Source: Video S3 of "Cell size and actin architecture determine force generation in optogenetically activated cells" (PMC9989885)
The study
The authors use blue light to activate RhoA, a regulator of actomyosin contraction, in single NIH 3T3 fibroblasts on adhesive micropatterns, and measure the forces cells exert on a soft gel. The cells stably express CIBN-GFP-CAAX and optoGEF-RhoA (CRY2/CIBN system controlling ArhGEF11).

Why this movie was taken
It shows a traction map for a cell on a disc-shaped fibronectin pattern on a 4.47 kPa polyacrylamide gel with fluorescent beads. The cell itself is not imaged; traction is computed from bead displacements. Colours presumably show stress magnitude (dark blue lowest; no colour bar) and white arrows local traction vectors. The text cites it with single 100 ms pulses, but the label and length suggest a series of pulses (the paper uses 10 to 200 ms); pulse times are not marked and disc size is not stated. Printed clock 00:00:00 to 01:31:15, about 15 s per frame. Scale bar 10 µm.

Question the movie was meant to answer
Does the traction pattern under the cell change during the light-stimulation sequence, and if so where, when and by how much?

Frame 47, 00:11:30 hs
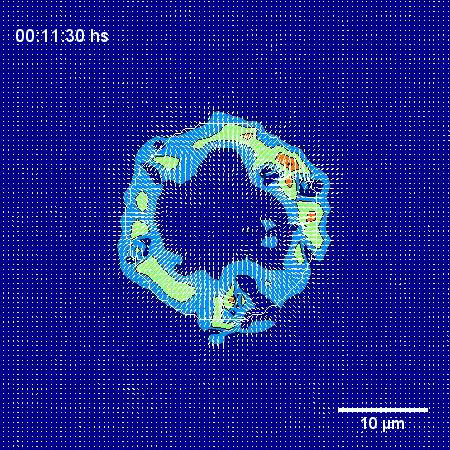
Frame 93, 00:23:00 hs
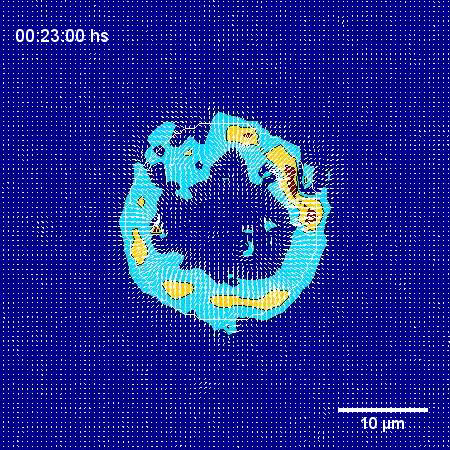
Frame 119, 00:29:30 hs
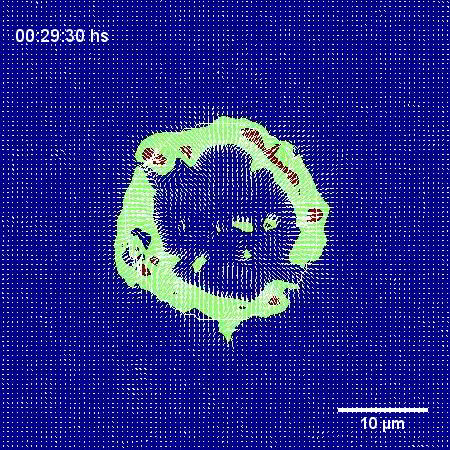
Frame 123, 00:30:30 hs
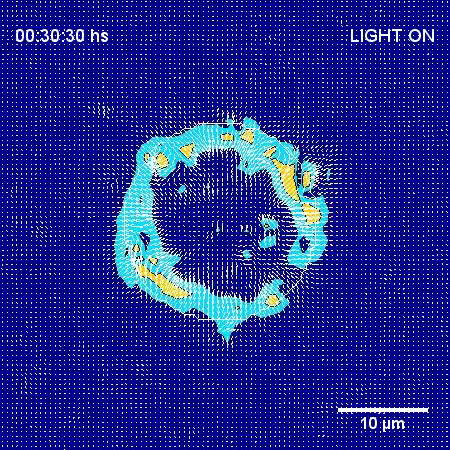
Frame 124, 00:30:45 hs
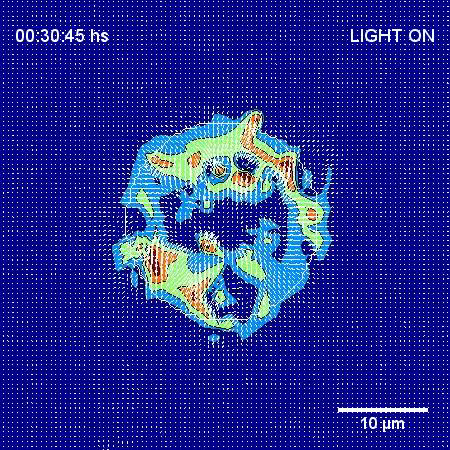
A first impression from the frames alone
Pulses fall at regular 41- and 61-frame intervals, so the 15 s response delay may come from joined recordings. Seen: first LIGHT ON labels at 10:00, 20:15, 30:30, 45:45, 01:01:00 and 01:16:15 are frames 41, 82, 123, 184, 245 and 306. The file therefore divides into three blocks of 41 frames, three of 61 and a last one of 60. At 15 s per frame, 41 and 61 frames are exactly 10 and 15 min counted inclusively. The large jump always falls between the last frame of one block and the first of the next, and the pattern at 30:45 is already almost the same as at 31:15. Inference: the movie may join separate recordings, with the pulse given between them and the clock recalculated from frame number. The first labelled frame would then be a pre-pulse frame, and the real gap before the next could be longer than 15 s. That would explain a rise that looks almost complete in one step, and it would undermine any latency or rise time read from this clock. A regular continuous protocol with a pulse just after the labelled frame would give the same numbers.

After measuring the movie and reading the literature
Light-pulse joins make this movie's clock doubtful
At 6 of 6 light pulses this one cell's pull jumps almost fully in a single frame, exactly where fixed-length blocks of the movie meet, so the printed clock should not be used to time the response, although missing time at the joins is not proven.

Limits first. The deciding evidence, acquisition timestamps, is not in these files, and the two sequence recordings are one disc cell and one hazard cell. A test of one fixed gap in both cells came out against the simplest version of the idea.

When blue light switches RhoA on, force should grow as GEF is recruited, RhoA activated and myosin engaged. The paper reports a rise of about two minutes, and 3.4 minutes to peak on discs. In this movie the pull appears to reach its maximum within one 15 s frame. Is that cell biology, or how the recording was assembled?

What is seen: light labels start at frames 41, 82, 123, 184, 245 and 306, at the same frames in the partner movie and both hazard movies. Hazard movies contain 367 frames, exactly three blocks of 41 and four of 61: 10 and 15 minutes at 15 s with both ends counted. An unbroken cycle would give 40 and 60. The movie clock puts pulses 615 and 915 s apart; Fig. 4a reads nearer 600 and 900 s. The six largest upward steps of the disc cell's force axes are the six joins, and 92-100% of the gain is there in the first frame. The cell's brightfield texture also changes there.

What is inferred: the movie is made of blocks with the pulse between them (about 85%). Whether a minute or more is missing is close to even (about 45%). For the disc cell, published fits expect at most 4% of the gain at 15 s, and allowing a gap reduces unexplained variance from 0.94 to about 0.2. Against this, the best gap ranges from 90 to 300 s. In the hazard cell two of six pulses need 0-30 s, only four of six joins are top steps, and first-frame share is 29-97%. Background texture shows no jump. The single-pulse fibronectin movie breaks at 41|42 but shrinks for another 2.5 minutes. A genuinely fast cell, or a short interruption in a somewhat fast cell, remains possible.

The published averages in Figs 1g, 4a and S1f rise gradually, so nothing here shows the paper's kinetics to be wrong. No passage read describes the joins. The finding is a caution about this movie's clock: do not read latency or rise time from it until timestamps are checked.

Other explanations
A. Blocks, but no meaningful lost time; this disc cell contracts within 15 s (about 30%). For: hazard pulses 1 and 2 fit 0-30 s gap, no background jump, an outlier can hide in the paper's mean of seven. Against: every published average disc curve rises over minutes and decays later; same step at 6 of 6 pulses, including 10 ms.
B. Some mixture: modest variable interruption (under about 1 min) plus a faster than average cell (about 15%). Fits the unequal best gaps; not separable here.
C. Analysis artefact, such as a changed bead reference or registration per block (about 5-10%). For: mmc2 shows a brightness step at the join. Against: brightfield cell texture changes too, and tractions return to baseline inside the same block.
D. Pulse given well before the label (under 5%). Against: first labelled frame still at baseline.
E. Repeated frames: none identical in the main movie (smallest change 16.4).

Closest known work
Nearest: PMC9989885 (source, opened), same protocol, plots averages that rise over minutes; left over is only that its movie clock and block lengths do not match that timing at 6 of 6 pulses in one cell. PMC5309899 (opened, passages): same optoGEF-RhoA/CIBN tool in MDCK, tractions plateau after about 1 min with a pulse every 10 s. PMC10511242 (opened, passages): optogenetic RhoA with TFM at one frame per minute, cannot resolve this. PMC5477492 and PMC9911700: abstract openings only. None discusses these joins.

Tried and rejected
Stress-map difference: not specific to joins. Background brightness, texture and shift in mmc3/mmc6: no consistent jump, so no independent sign of lost time. mmc2 whole-image shift of 5.75, -4.05 px at 41|42: debris moved only 1.8 px and local shifts disagree, so not called a stage move. mmc2 brightness step (+13% in one frame, largest in that movie) supports a discontinuity but contraction or focus could also cause it; its label starts at 42, not 41. mmc2 area: first drop 933 of 3705 px, minimum at frame 52 (reported by the script as 51, index confirmed from the listed series); confounded by brightness. Single fixed gap for both cells: rejected. Fits are poor evidence alone because parameters are population averages. Disc size unresolved: ring about 203 px, bar 90 px = 10 um.

